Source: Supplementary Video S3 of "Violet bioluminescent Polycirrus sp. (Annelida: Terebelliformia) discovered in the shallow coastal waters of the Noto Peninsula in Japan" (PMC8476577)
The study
The authors examine an undescribed marine worm, Polycirrus sp. ISK (Annelida, Terebelliformia), from shallow coastal water. The genus includes species known to produce light. They look at its form, behaviour, response to stimulation, gene expression and chemistry. Terebellid worms carry many long, thin tentacles at the head end, and this genus has no branchiae (gills).

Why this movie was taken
It is the laboratory counterpart of films made in the sea. A living worm was stimulated by an electric shock; the time and number of shocks within the clip are not stated. It is a single-panel colour camera recording. No dye or fluorescent marker is described, so colours are those recorded by the camera (white balance 5800 K, sensitivity 11 lux, shutter 1/60 s, automatic iris, 60i). The file has 287 frames; no clock or scale bar is seen in the frames checked, and the real duration is not stated.

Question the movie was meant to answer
How does the worm respond to electric stimulation, and is any light produced; if so, where on the animal, in what colour and with what timing?

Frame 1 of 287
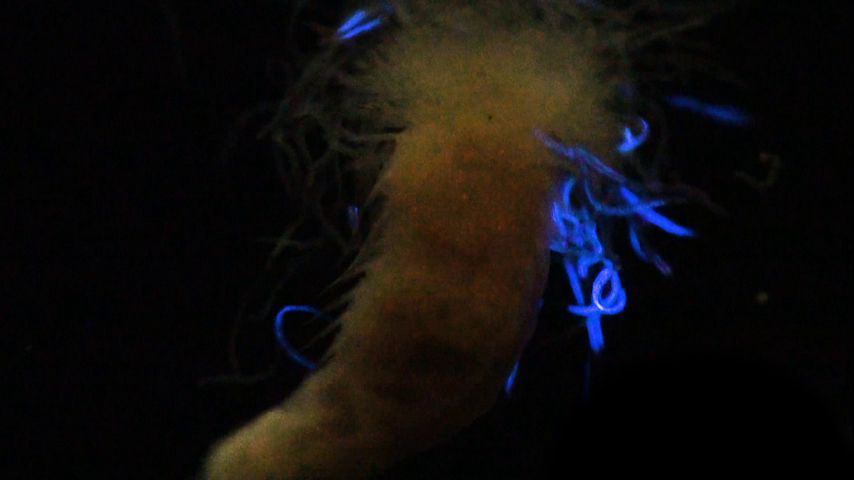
The worm is a soft-bodied annelid whose head bears a dense crown of long tentacles. In terebellids generally, these gather food particles using cilia, mucus and muscle. With no gills in this genus, gas exchange probably takes place across the thin body wall and tentacle surfaces. The shock tests whether excitation, probably carried by nerves, triggers light-producing cells, and whether the light is confined to particular parts of the body.

The tentacles are already emitting blue light in this first frame, so the dark baseline and the start of the response are not shown. The shock may have come earlier, or handling may have set off the glow. Only some tentacles are lit: a coiled, tangled group beside the anterior trunk and a few scattered others, while many more in the crown stay dark. The light-producing machinery therefore seems to be switched on tentacle by tentacle, or along stretches of them, rather than through the whole crown at once. The glow follows the tentacles with no obvious luminous cloud in the water, which favours light from within or on the tentacle tissue. The trunk shows no comparable emission; its dim, warm-toned outline is probably weak background illumination. A single frame cannot show whether the isolated lit pieces have been shed or simply join unlit stretches.

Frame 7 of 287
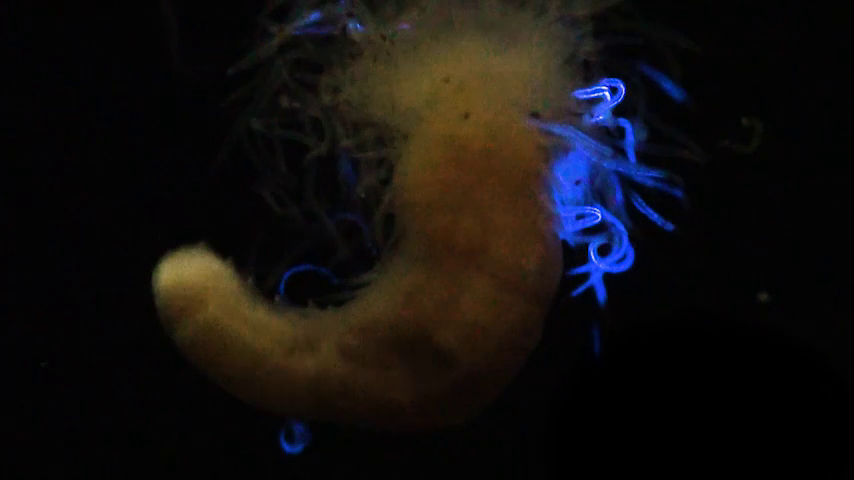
The worm is now moving its trunk while its tentacles keep glowing. The rounded free end of the body, probably the tail, swings up and inward until the trunk forms a hook. Longitudinal muscles on the inner side are probably shortening against the fluid-filled body cavity, perhaps as an escape or withdrawal response. The trunk stays unlit as its muscles work, so movement alone does not make it luminesce.

The tentacles beside the anterior trunk stay lit throughout, so their light is sustained here rather than a single-frame flash. Some coil tighter and brighten, with fine, intense lines along their loops. Light-producing material may be concentrated along one edge or groove, though sharper focus could also reveal this. The gaps in the tangle fill with a diffuse glow that stays local. This could be luminous mucus, which weakens my earlier tissue-only reading, but overlapping, out-of-focus tentacles would look similar. A small lit coil emerges beyond the trunk's outer bend, probably exposed by the movement rather than newly switched on.

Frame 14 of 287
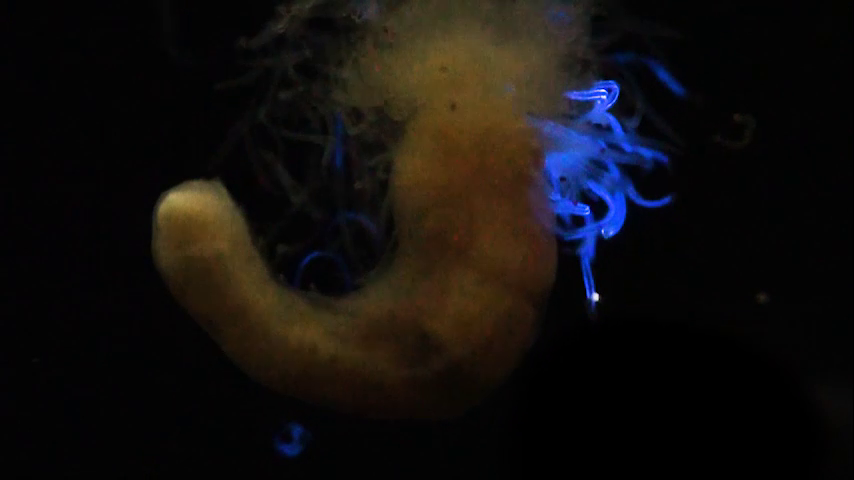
The tentacles are actively contracting and rearranging while still glowing, so light output and muscle activity continue together. In the tangle beside the anterior trunk, one ring-shaped coil opens into a broad arc and another tentacle curls its free end. Below them, a faint, apparently isolated stretch is drawn up toward the tangle, becomes visibly continuous with it and brightens. That piece was therefore probably part of a tentacle with a dim or out-of-focus gap, not a shed fragment. Contraction could pack its light-producing material more densely, though stronger emission or better focus could also explain the brightening. The white spot now at its end may be intense local emission saturating the camera, or an adhering particle reflecting light.

The trunk lifts further and its tail end rises, still without blue emission. The small lit coil stays behind and loses about a third of its light within these few frames, while the tangle stays bright. A piece cut off from the worm could run down alone in this way, which makes a shed tentacle piece more plausible, but an unlit connection remains possible.

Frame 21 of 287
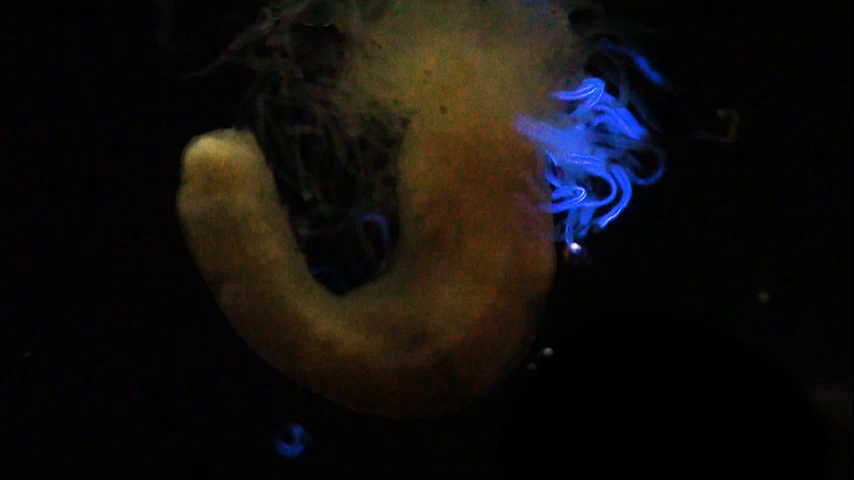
The tentacles do not share one time course: light fades in some while the tangle beside the anterior trunk stays bright. In the bend of the body, one straight lit stretch disappears within a few frames and the lower arc dims steadily, while a neighbouring arc still glows along part of its length. This supports local control or local exhaustion of the light reaction, although the approaching trunk and shifting focus may hide some of the light.

The trunk closes into a tighter U, its tail end rising toward the crown and still unlit, which fits continued shortening of the inner longitudinal muscles. In the bright tangle, the hanging tentacle retracts and outward-pointing ones fold inward, so emission continues through contraction. The white spot travels with the retracting tip; similar spots away from any glow now make an adhering reflective particle likelier than saturated emission. The small lit coil stays put as the trunk moves, strengthening the case for a detached, still luminous piece.

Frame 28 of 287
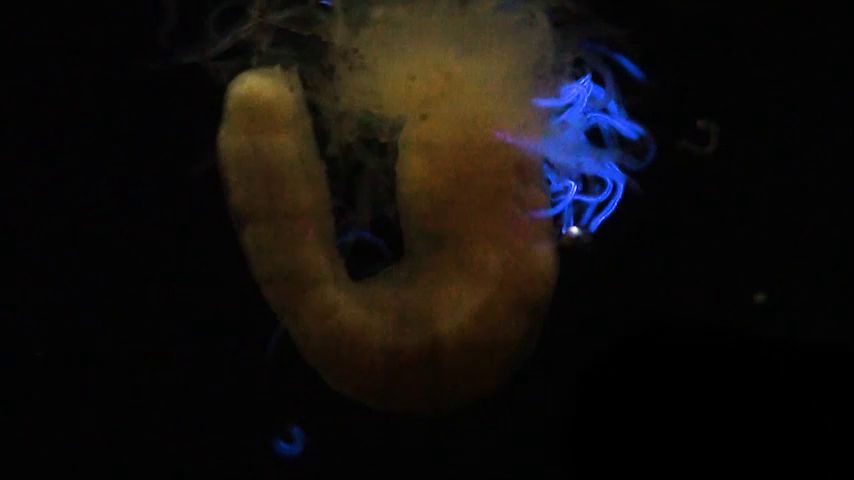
The worm keeps folding, probably through continued shortening of the inner longitudinal muscles, and its tail limb now lies almost parallel to the anterior trunk, with the tip near the crown. Shallow transverse creases become clearer along the tail limb, consistent with the body wall shortening, and the trunk still emits no visible light. Many unlit tentacles thin out of the narrowing bend, either drawn toward the crown or hidden by the tail. If they are retracting, tentacle contraction alone does not trigger light either.

The remaining lit tentacle in the bend relaxes from a hook into a broad, dim arch, so its weak emission persists. A faint lit strand emerges outside the tail limb as the trunk moves across, so the lower arc I described as dimming may have been at least partly covered, weakening that evidence for local exhaustion. The tangle stays bright while drawing in slightly, and one of its tentacles lies over the trunk. The separate coil also still glows, with little sign of decay.

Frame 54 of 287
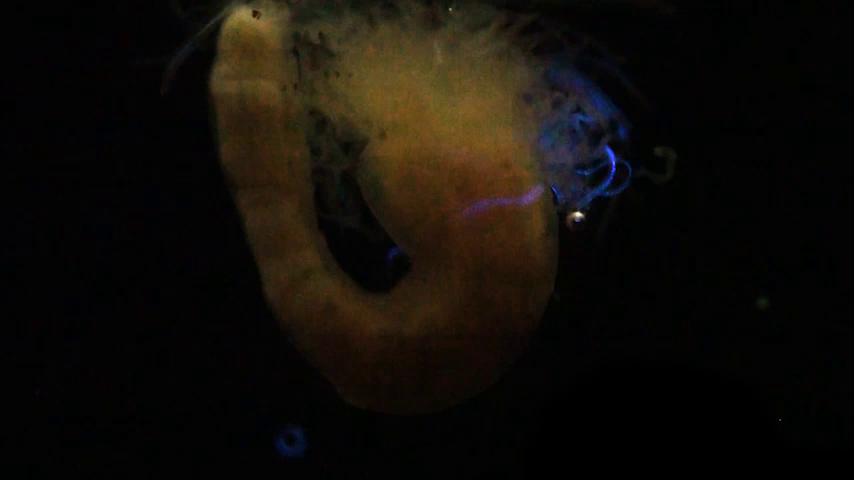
The light reaction is now running down across the tentacle tangle, and at different rates. The upper tentacles fade first, leaving dull tissue still visible, while a lower loop stays bright longest and then dims except for a short stretch. The trunk's brightness barely changes, so camera exposure is an unlikely cause. The tentacles probably exhaust their available substrate or lose excitation at their own pace, which strengthens the case for local control. The diffuse glow fades with them and does not drift away, making overlapping tentacles likelier than persistent luminous mucus.

One tentacle lying over the trunk runs against this trend: nearly invisible just before, it now appears as a crisp lit strand. It may have been excited anew, or have moved into view and focus. The separate coil dims slowly and rounds into a ring, perhaps through its own muscle.

The tail limb lengthens past the crown's base, so extension, perhaps by circular muscles, now accompanies the bending.

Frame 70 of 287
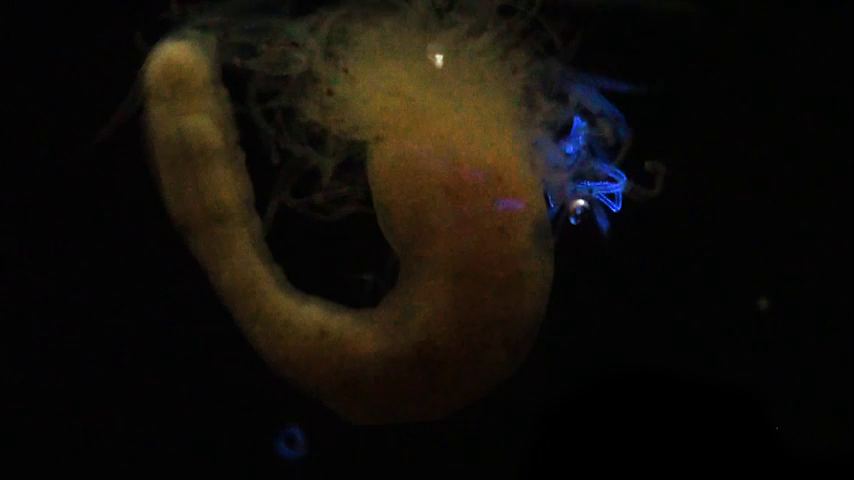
The tentacles are still producing light, and the strand lying over the trunk now gives it as a rapid stutter. It flares about four times in this interval, each flare lasting only one to a few frames before the glow sinks or almost vanishes, and then it shortens to a small stretch. The separate coil stays nearly steady over the same frames, so camera flicker cannot explain this. Repeated flashing fits best, though twisting could contribute. Polycirrus tentacles pinched with tweezers also give trains of flashes of about 0.1 s each (PMC10049758).

In the tangle, light keeps falling at first and then climbs back: the loop that had been fading stays lit as it extends, then folds sharply, probably by muscle contraction, and ends brighter, with another intense stretch appearing above it. My account of the light running down through exhaustion was therefore premature: these tentacles evidently kept usable reserves, and excitation probably rises and falls locally. The fine parallel lines in the folded loop could be luminous margins or neighbouring folds.

The tail limb swings away from the crown, probably as inner longitudinal muscles relax and outer ones shorten. This exposes many unlit tentacles, so the tail had probably hidden at least some of those I thought might be retracting. The lit strand in the bend fades out, and the trunk remains without visible emission of its own.

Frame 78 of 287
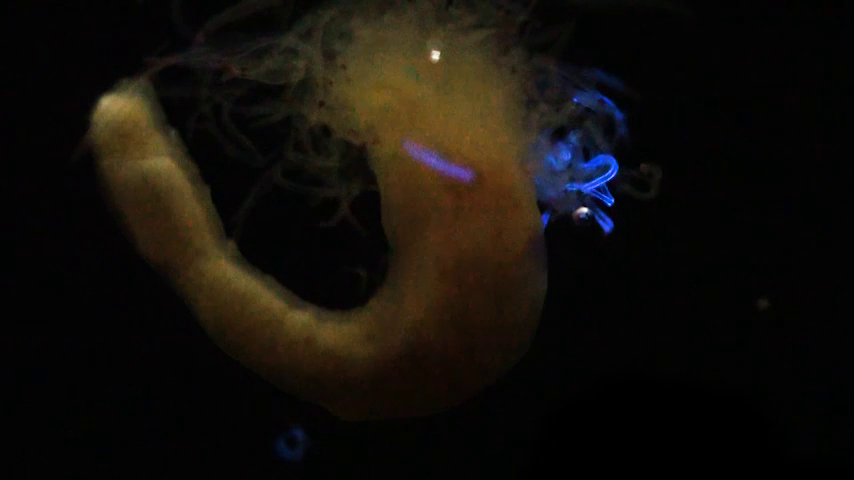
The tentacle light now pulses quickly: a strand lying over the anterior trunk flashes four times in eight frames, nearly going dark between some flashes, and ends bright in nearly the same place. A second short stretch below it glows at first, then goes dark and stays dark, so the two are out of step. This lower stretch lies where the strand flared before, so it is probably that same tentacle, shortened and now switched off, while a neighbour has taken up flashing. The tangle and separate coil stay lit throughout, making a camera change unlikely. Excitation probably rises and falls locally, although twisting of the strand could contribute. The violet cast of both stretches probably comes from blue emission added to the trunk's warm light.

In the tangle, the sharp fold opens into a rounded loop, still bright, and an upper arc brightens as the intense stretch near it softens.

The unlit tail limb keeps swinging away from the crown. A narrowing deepens behind its swollen end, suggesting local circular-muscle contraction pushing body fluid along. A thin strand, probably an unlit tentacle, appears to stretch between crown and tail tip.

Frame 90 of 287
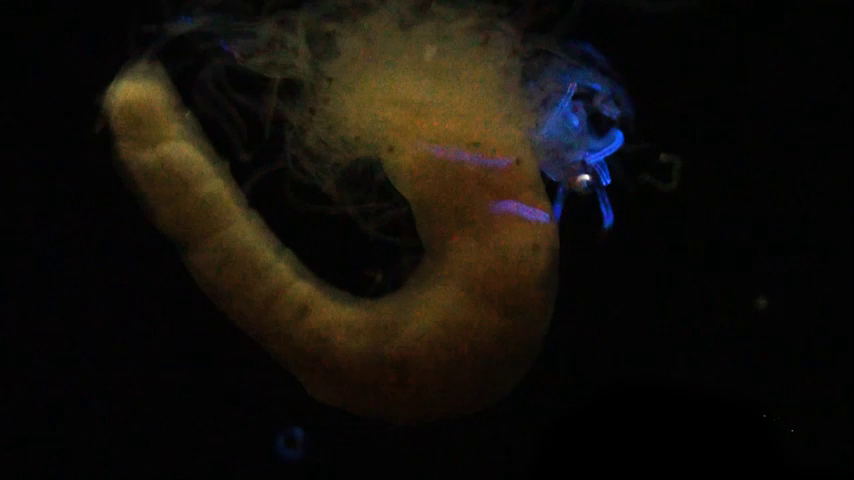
The tentacles keep pulsing stretch by stretch. The strand lying over the anterior trunk stays lit for most of the interval, wavering from frame to frame, then almost vanishes just as a short stretch below it begins to glow; shortly afterwards both are lit, the upper dimmer and the lower brighter. The overlap means they do not simply alternate. If this lower stretch is the one that went dark earlier, it stayed off for about a dozen frames and still recovered. It meets a lit tentacle hanging from the tangle at the trunk's edge, so the two may be parts of one tentacle. The tangle and separate coil remain lit throughout. Faint emission also appears among tentacles on the opposite side of the crown, hinting at wider recruitment.

The tail limb's narrowing fills out while transverse creases multiply along it, suggesting circular muscles relax as longitudinal muscles shorten. Its outward swing stops and begins to reverse. The trunk still shows no emission of its own during this contraction.

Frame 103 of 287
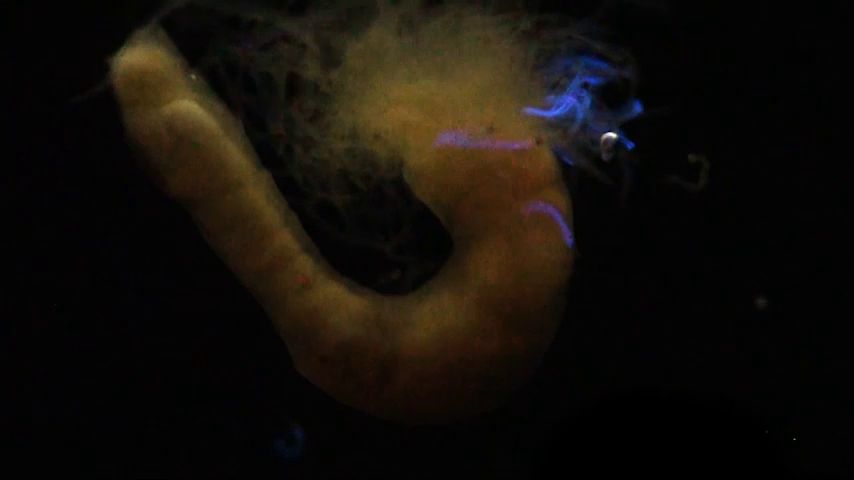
The tentacles keep switching their light on and off locally, and the two stretches lying over the anterior trunk show it most clearly. The upper one flashes about every three frames through the whole interval, dimming strongly between flashes. The lower one keeps a different schedule: it glows steadily at first, goes dark for about three frames while the upper continues flashing, then relights as an arch along the trunk's edge. Both end lit. Recovery within so few frames argues against exhaustion and favours repeated excitation of each stretch on its own rhythm, though twisting may contribute.

The tentacles hanging from the tangle dim at about the time the lower stretch goes out, but stay largely dark when it returns. If they are one tentacle, as I suggested, its parts are controlled separately. Higher in the tangle, lit tentacles rearrange into a branching cluster. The faint emission across the crown mostly disappears, so my hint of wider recruitment gains no support, while the separate coil dims slowly and without any flicker.

The unlit tail limb keeps a furrow behind its tip as the region next to it bulges and the creases farther along smooth out. Shifting muscle contraction is probably redistributing body fluid.

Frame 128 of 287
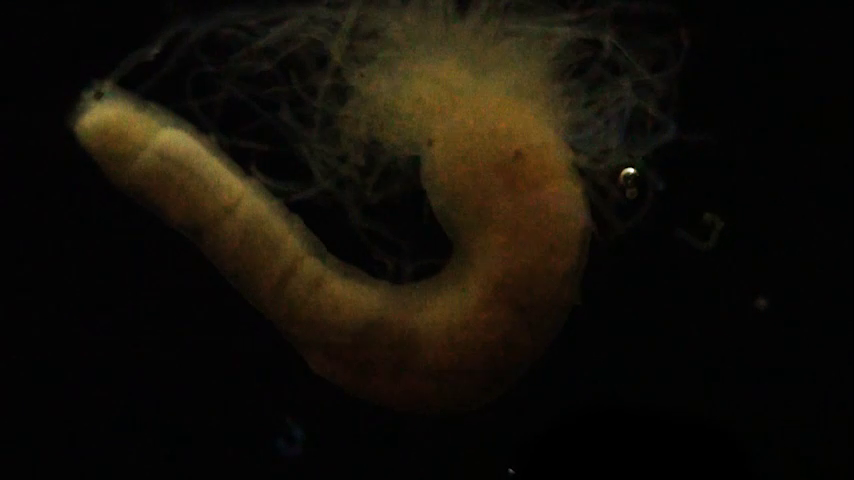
The tentacles now go dark almost together, the first shared shutdown in this movie. Until then they kept acting locally: the upper stretch over the anterior trunk faded while the lower one brightened strongly, and small spots lit briefly elsewhere in the crown. The tangle and the lower stretch then dim sharply at about the same time and are nearly extinguished by the end. The trunk stays as bright as before and unlit tentacles remain visible where the tangle glowed, so neither camera exposure nor movement out of view explains the loss. Local control therefore seems to sit beneath a common drive, probably nervous excitation or the shock itself, that has now lapsed. Simultaneous exhaustion seems less likely but is not excluded.

The separate coil keeps a faint glow and does not share the abrupt drop, as expected of a detached piece.

The tail limb swings outward again with deeper creases, while thin, unlit strands, probably tentacles, still reach its tip from the crown.

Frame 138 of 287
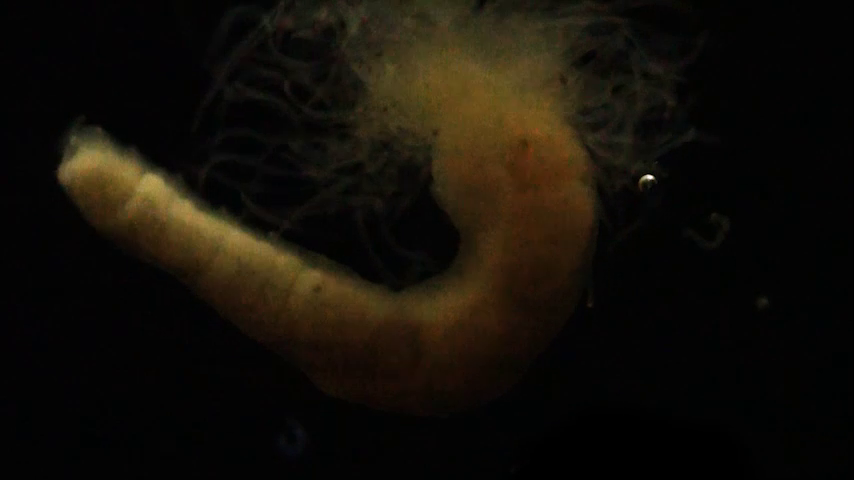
The tentacles stay dark while the worm keeps moving, so contraction of the body and tentacles does not by itself trigger light. The last bluish trace in the tangle fades to the dull grey of its unlit neighbours, and no stretch relights as it did during the pulsing. This supports a lapse of the common drive, though without another shock, spent reserves cannot be excluded. The separate coil beyond the trunk's outer bend keeps a very weak blue glow, as if running down on its own. The white spot still shines beside dark tentacles, further evidence that it is a reflective particle or bubble.

The tail limb swings steadily outward, opening the U, probably as outer longitudinal muscles shorten and inner ones relax. The furrow behind its tip persists, suggesting sustained local contraction. The thin strands linking crown and tail tip fade from view as the tip moves away, and unlit tentacles curl nearer the crown; they have probably let go or retracted, though focus could hide them.

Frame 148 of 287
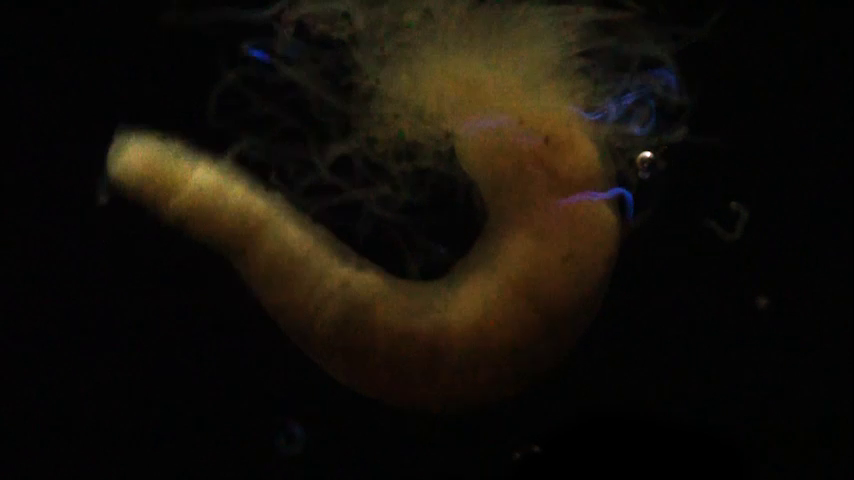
The tentacles have recovered and are lighting again after their shared dark interval, so they still held usable reserves. This makes simultaneous exhaustion an unlikely cause of the shutdown and strengthens the case for a lapse in excitation. The light returns in sequence: faintly in the stretch crossing the anterior trunk, next in the tangle beside it, then in an upper stretch over the trunk, and finally as an intense short piece across the crown. A new shock or renewed nervous activity could supply the common drive, with each tentacle responding at its own threshold or delay. The late piece across the crown revives my earlier hint of wider recruitment, though most tentacles stay dark.

The separate coil stays very faint and does not relight, as expected if it is cut off from the worm's nerves.

The tail limb is still swinging outward when the glow returns; only later does it rise and tighten the bend, its furrow softening. The trunk remains unlit, and the light clearly starts before this renewed bending.

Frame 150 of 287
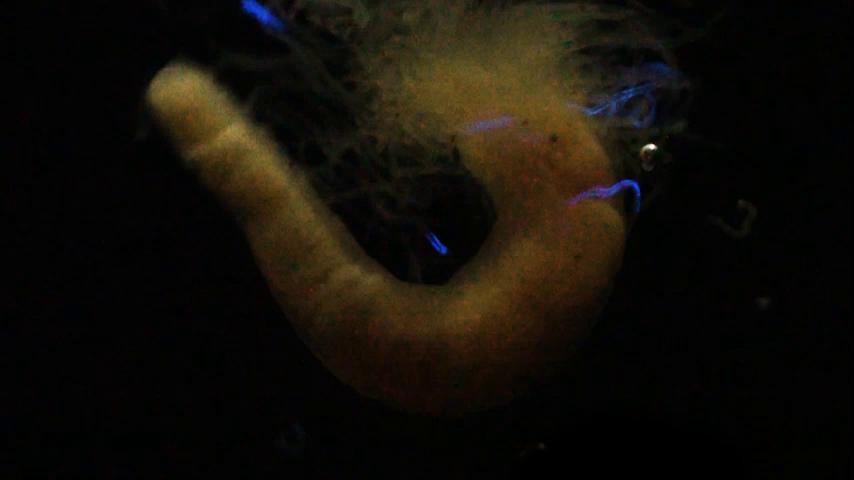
The renewed excitation is recruiting more tentacles while the first ones stay lit. A short stretch in the bend of the body, barely visible before, brightens strongly in nearly the same place, so it has probably switched on rather than been uncovered. It shows two close, parallel bright lines, which could be the luminous margins of a single grooved tentacle or two adjacent tentacles. The piece across the crown also intensifies as it shifts outward, supporting wider recruitment, though most tentacles remain dark. Over the anterior trunk, the upper stretch strengthens while a small neighbouring patch glows briefly and fades, so local differences persist within the shared response.

The separate coil stays very faint, consistent with lost nervous input.

The unlit tail limb rises rapidly and tightens the U, probably through inner longitudinal muscles. The furrow behind its tip looks sharper again, so its earlier softening may have been only a change of angle or focus.

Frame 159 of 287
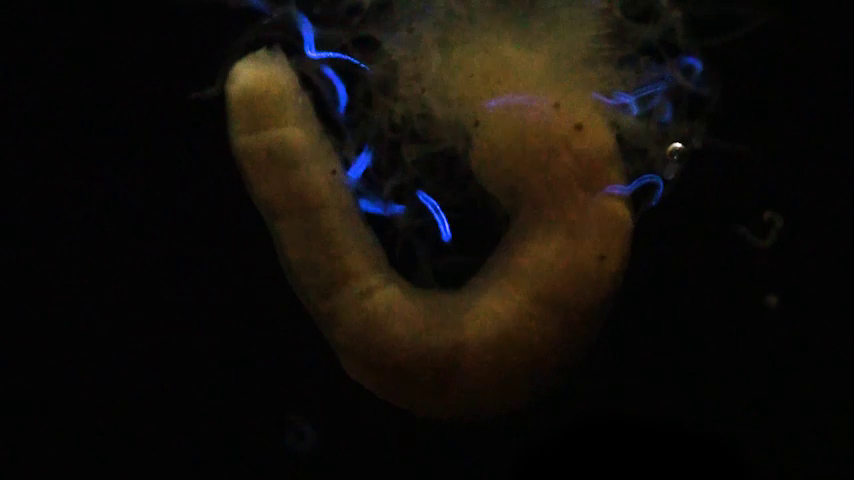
The worm is recruiting a new group of tentacles on the tail side of the crown. Light appears first in a strand near the crown, then in a stretch beside the tail tip, and finally in two pieces farther down the tail limb, all bright by the end. The order could reflect excitation spreading, or separate tentacles responding with different delays. These tentacles lie where the tail limb has just swung in, so touch may add to the shock's effect. The tail has already slowed before the last pieces light, which makes simple uncovering less likely.

The stretch in the bend keeps its lower end in place while its glow lengthens toward the crown. Its two bright lines stay parallel along a curve, favouring luminous margins of one grooved tentacle over two neighbours.

The tangle stays lit and the arch at the trunk's edge dims slightly, so recruitment is not uniform brightening. The detached coil remains faint, and the trunk shows no emission.

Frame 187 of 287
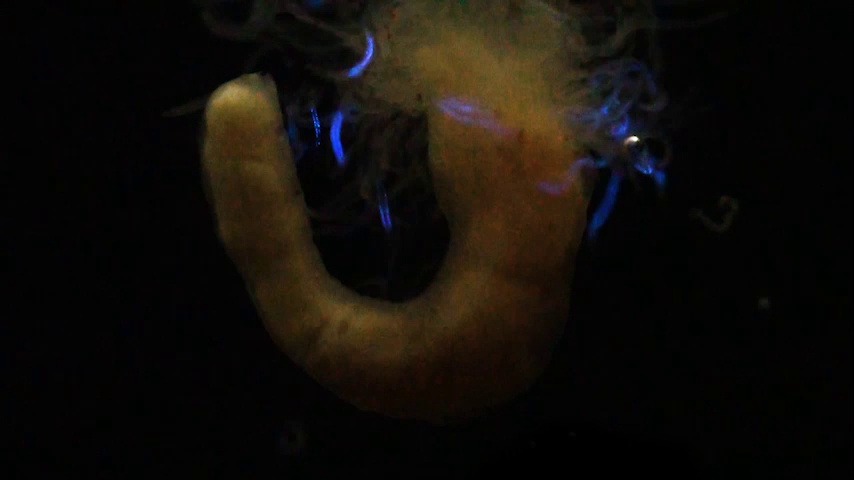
The tail-side tentacles are now pulsing too, so the local on-off control seen over the anterior trunk is not special to that group. A short stretch touching the tail limb goes dark for two frames, relights for a single bright frame, then fades again. The two-lined stretch in the bend wavers on a schedule of its own: it dips just as its neighbour relights and recovers as that neighbour fades, so the two do not share one excitation. The longer stretch between them and the crown stays lit throughout. Meanwhile another piece lights nearer the crown, and a tentacle hanging from the tangle brightens late.

The paired lines persist as the bend stretch straightens and curves, further supporting luminous margins. This worm's thick tentacles are deeply grooved, while its thin ones are plain cylinders (PMC10049758), so paired lines could mark the grooved type. A newly visible strand near the tail tip glows as a row of dots, possibly discrete light-producing cells or glands, though the camera may break up a thin line.

The detached coil loses nearly all its remaining blue and looks much like unlit tissue, having run down smoothly without relighting.

The unlit trunk's anterior bulge and inner notch smooth out, probably as its muscles relax and body fluid redistributes.

